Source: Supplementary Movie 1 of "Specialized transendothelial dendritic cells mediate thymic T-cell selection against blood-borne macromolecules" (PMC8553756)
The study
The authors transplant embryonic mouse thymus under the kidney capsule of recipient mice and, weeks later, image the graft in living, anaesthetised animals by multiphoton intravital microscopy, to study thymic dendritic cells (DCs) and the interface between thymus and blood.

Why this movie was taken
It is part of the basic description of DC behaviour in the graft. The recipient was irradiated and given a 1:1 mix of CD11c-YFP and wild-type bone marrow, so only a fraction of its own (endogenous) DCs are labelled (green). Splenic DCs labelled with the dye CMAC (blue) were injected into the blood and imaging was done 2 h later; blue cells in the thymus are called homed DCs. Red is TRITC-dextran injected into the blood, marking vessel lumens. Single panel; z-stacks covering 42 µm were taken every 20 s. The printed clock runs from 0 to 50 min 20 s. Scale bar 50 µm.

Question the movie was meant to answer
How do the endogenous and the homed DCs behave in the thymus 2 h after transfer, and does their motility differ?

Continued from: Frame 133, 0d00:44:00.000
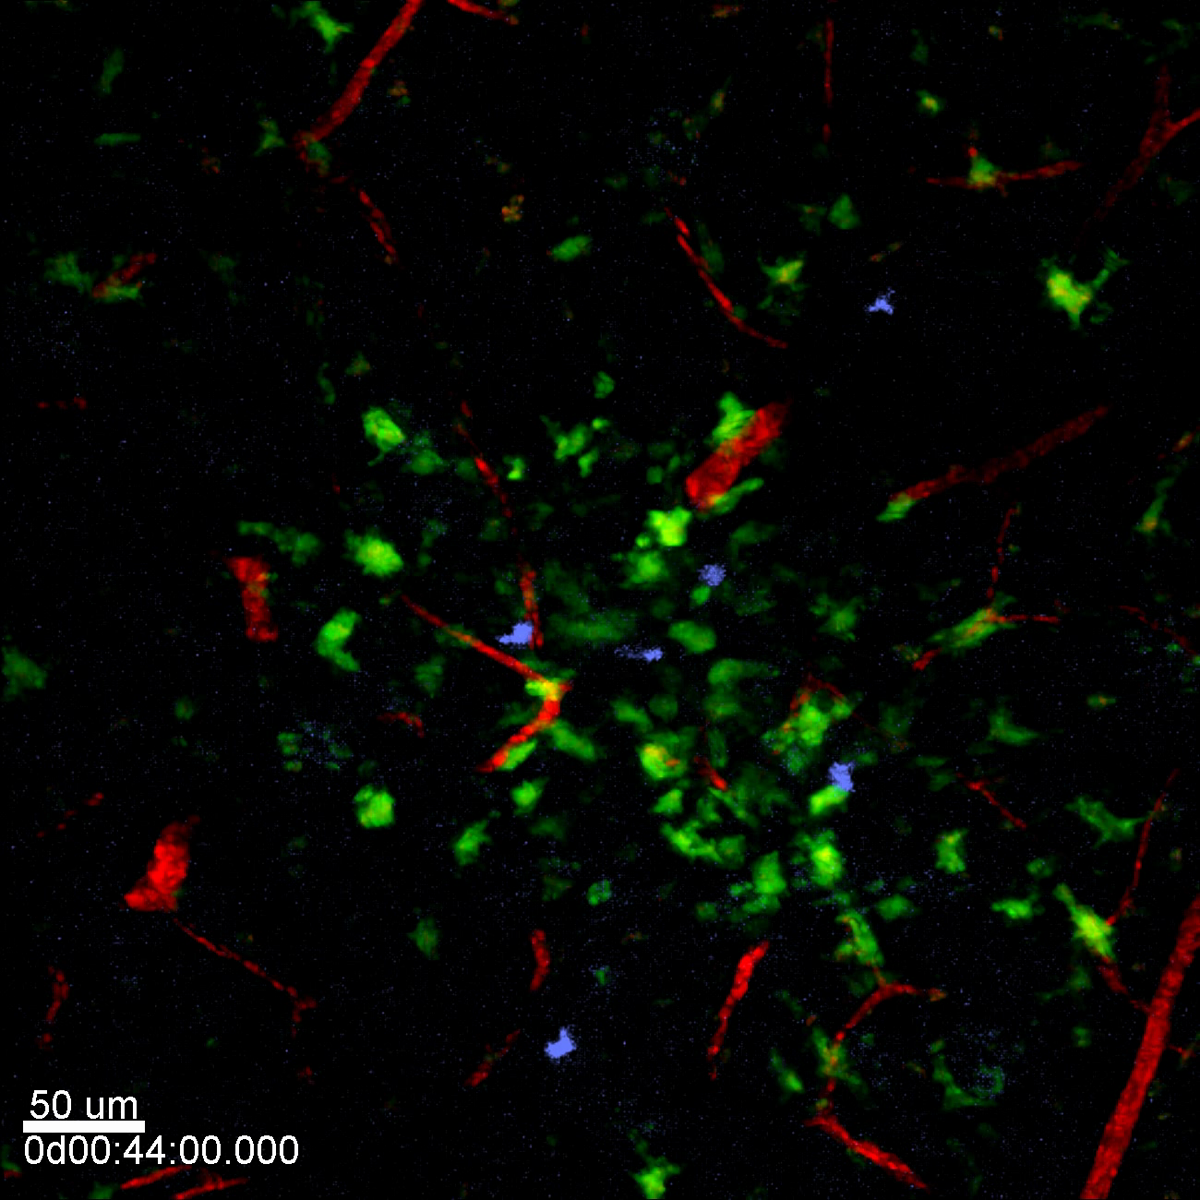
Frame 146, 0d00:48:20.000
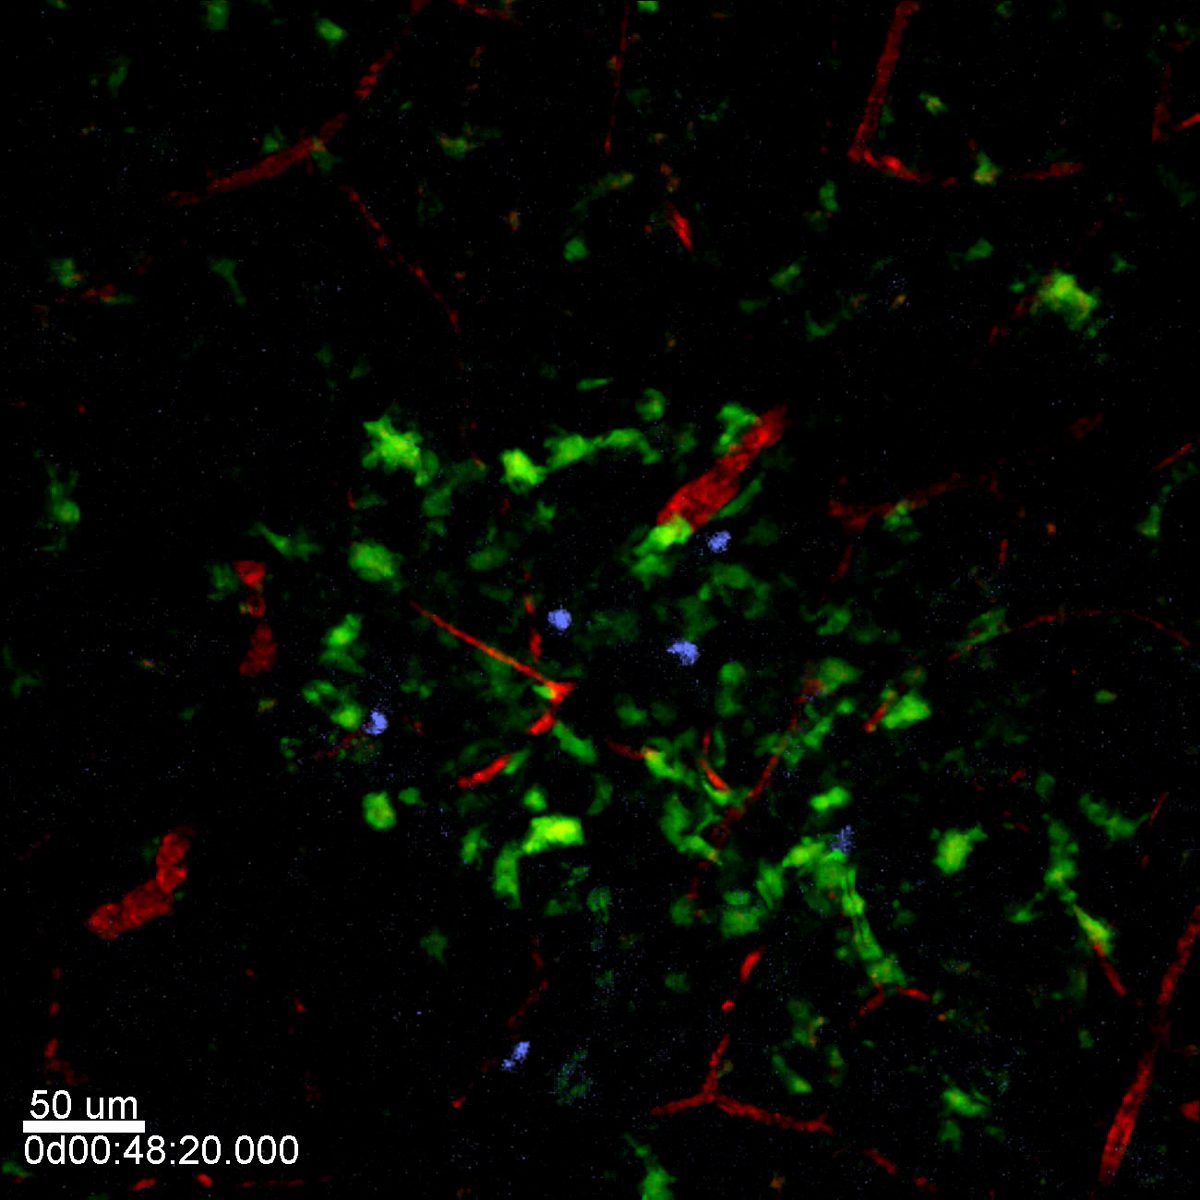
Homed DCs keep patrolling, and their contacts with both vessels and resident DCs prove brief. The DC between the two capillaries crosses the shorter one over about three minutes, then rounds up on the far side, having moved about 20 µm. Crossing a lumen that stays dextran-filled fits crawling over or under the vessel rather than along its inside. The DC that met a YFP cell slides past it, covering about 25 µm by 47.7 min, fastest near 45 min, so I was too quick to suggest an adhesive stop. Another creeps about 15 µm toward a wide vessel, and an outlying one covers nearly 20 µm, then slows. A fifth, beyond the cluster, drifts less than 10 µm. The thin, drawn-out DC shortens, shifts 5–10 µm toward a YFP cell and dims to a trace.

Most endogenous DCs reshape in place; one elongates toward the wide vessel's end.

By 48.3 min many vessels and YFP cells are exchanged at once while the capillary fork persists, indicating another depth displacement. A homed DC newly visible beside YFP cells therefore need not have just arrived, nor has the fifth necessarily left. The thin DC's place brightens strongly at this depth, so its dimming was probably movement out of the imaged volume.

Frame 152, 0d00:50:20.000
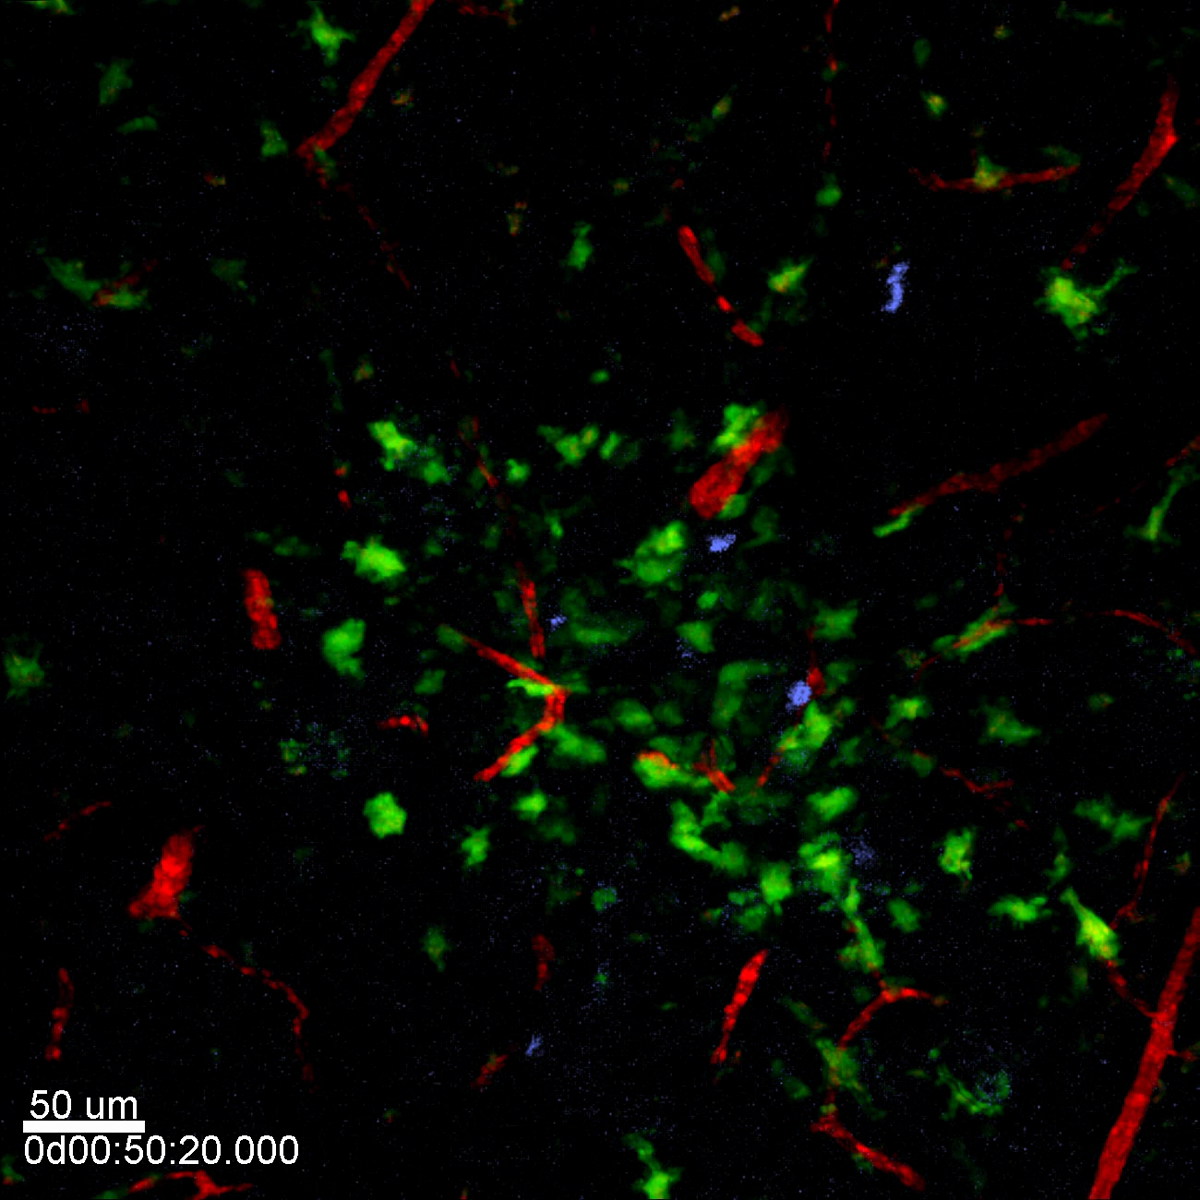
Homed DCs largely hold position in these last two minutes, after the tissue returns within 20 s to its earlier depth and vessels and YFP cells are exchanged together again. The homed DC that had just appeared beside YFP cells drops out with that shift, while one beyond the cluster reappears, so neither newly arrived nor left. The latter then draws out into a sinuous shape without travelling far, showing that a DC can reshape without migrating.

The DCs near the short capillary and wide vessel stay put, though the first shrinks to a trace by 50.3 min, as does the outlying one. Another brightens from 49 min beside a capillary among YFP cells, probably coming into the imaged depth; blood entry is not shown.

Endogenous DCs remain anchored, one spreading along the capillary fork. Over the whole movie, homed DCs are the more motile group here, alternating crawling with pauses: after drift correction a homed DC typically shifts about 11 µm in three minutes, a YFP cell under 2 µm. With about a dozen homed tracks, some of them broken or swapped, in one graft with repeated depth shifts, the size of that difference is provisional.

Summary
The thymus graft is a perfused organ in which resident DCs, and newcomers from blood, can display antigens to developing T cells. Dextran stayed largely within vessel lumens throughout. Endogenous CD11c-YFP DCs formed a central cluster, probably medullary, and gripped vessels elsewhere; most reshaped in place for 50 min. The few homed DCs alternated probing and crawling. Until 6 min they mostly probed locally; from about 7.5 min some migrated, and by 19 min two abutted one bright YFP cell with a third about 25 µm away. They left and returned, two flanking it at 32 min, before their signals dispersed or faded by 37 min. Meanwhile another homed DC crossed a separate region in bursts, netting about 35 µm between 37.7 and 44 min. Late on, one crossed a perfused capillary, probably over or under it, and most then paused. Abrupt exchanges of vessels and cells at 15.3, 37.3 and 48.3 min were depth displacements, on top of a slow depth drift, so appearance or fading of a DC is rarely evidence of arrival or departure. No DC was clearly seen leaving the blood.

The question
Homed DCs were more motile than endogenous DCs in this graft. Corrected for sideways tissue drift, homed DCs shifted a median of about 11 µm in three minutes against 1.6 µm for YFP cells. Nearly all homed tracks exceeded 10 µm in some three-minute window, but only about one in ten YFP tracks did. Homed DCs typically crawled at roughly 3–6 µm/min, with faster bursts, pauses and reversals; the clearest stretches are 9–19, 28–37 and 38–48 min. Most endogenous DCs extended and retracted processes while staying beside the same vessels, as comparison of 0, 32 and 50 min shows. The populations overlap: a compact YFP cell travelled about 35 µm between 7 and 13 min, while some homed DCs barely moved for long periods. About a dozen homed tracks, uncertain identities and depth shifts limit the comparison, and crowding may hide YFP-cell exchange. Tracking across several grafts is needed.

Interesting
Homed DCs repeatedly visited one bright YFP cell between 0 and 37 min. This could reflect an adhesive niche, a local chemokine or chance confinement. The visits are fairly certain, direct contact less so, and the cause is unknown. Comparing contact durations with randomised tracks, then blocking integrins or chemokine receptors, would test it.

Several YFP DCs held the same vessels from 0 to 50 min, including a wide vessel near the cluster and a lateral branch point, while reshaping. A slender YFP body also settled onto the central capillary fork between about 20 and 26 min, and YFP signal stayed there, so such positions may also be newly taken. Anchoring could favour capture of blood antigen; in other work some thymic DCs take up a transendothelial position and sample it [PMC12626115]. Persistence is fairly certain although replacement by similar cells is possible; sampling was not seen. Photoconversion would test residence, and a labelled blood antigen with wall staining would test uptake.

Homed DCs ranged from nearly stationary to persistently crawling, the longest runs often occurring away from the bright YFP cell. This could reflect DC subtype, recent arrival or local tissue cues. I am moderately confident of the variation, not its cause. Transferring sorted subsets and imaging at several times with medullary markers could separate these.

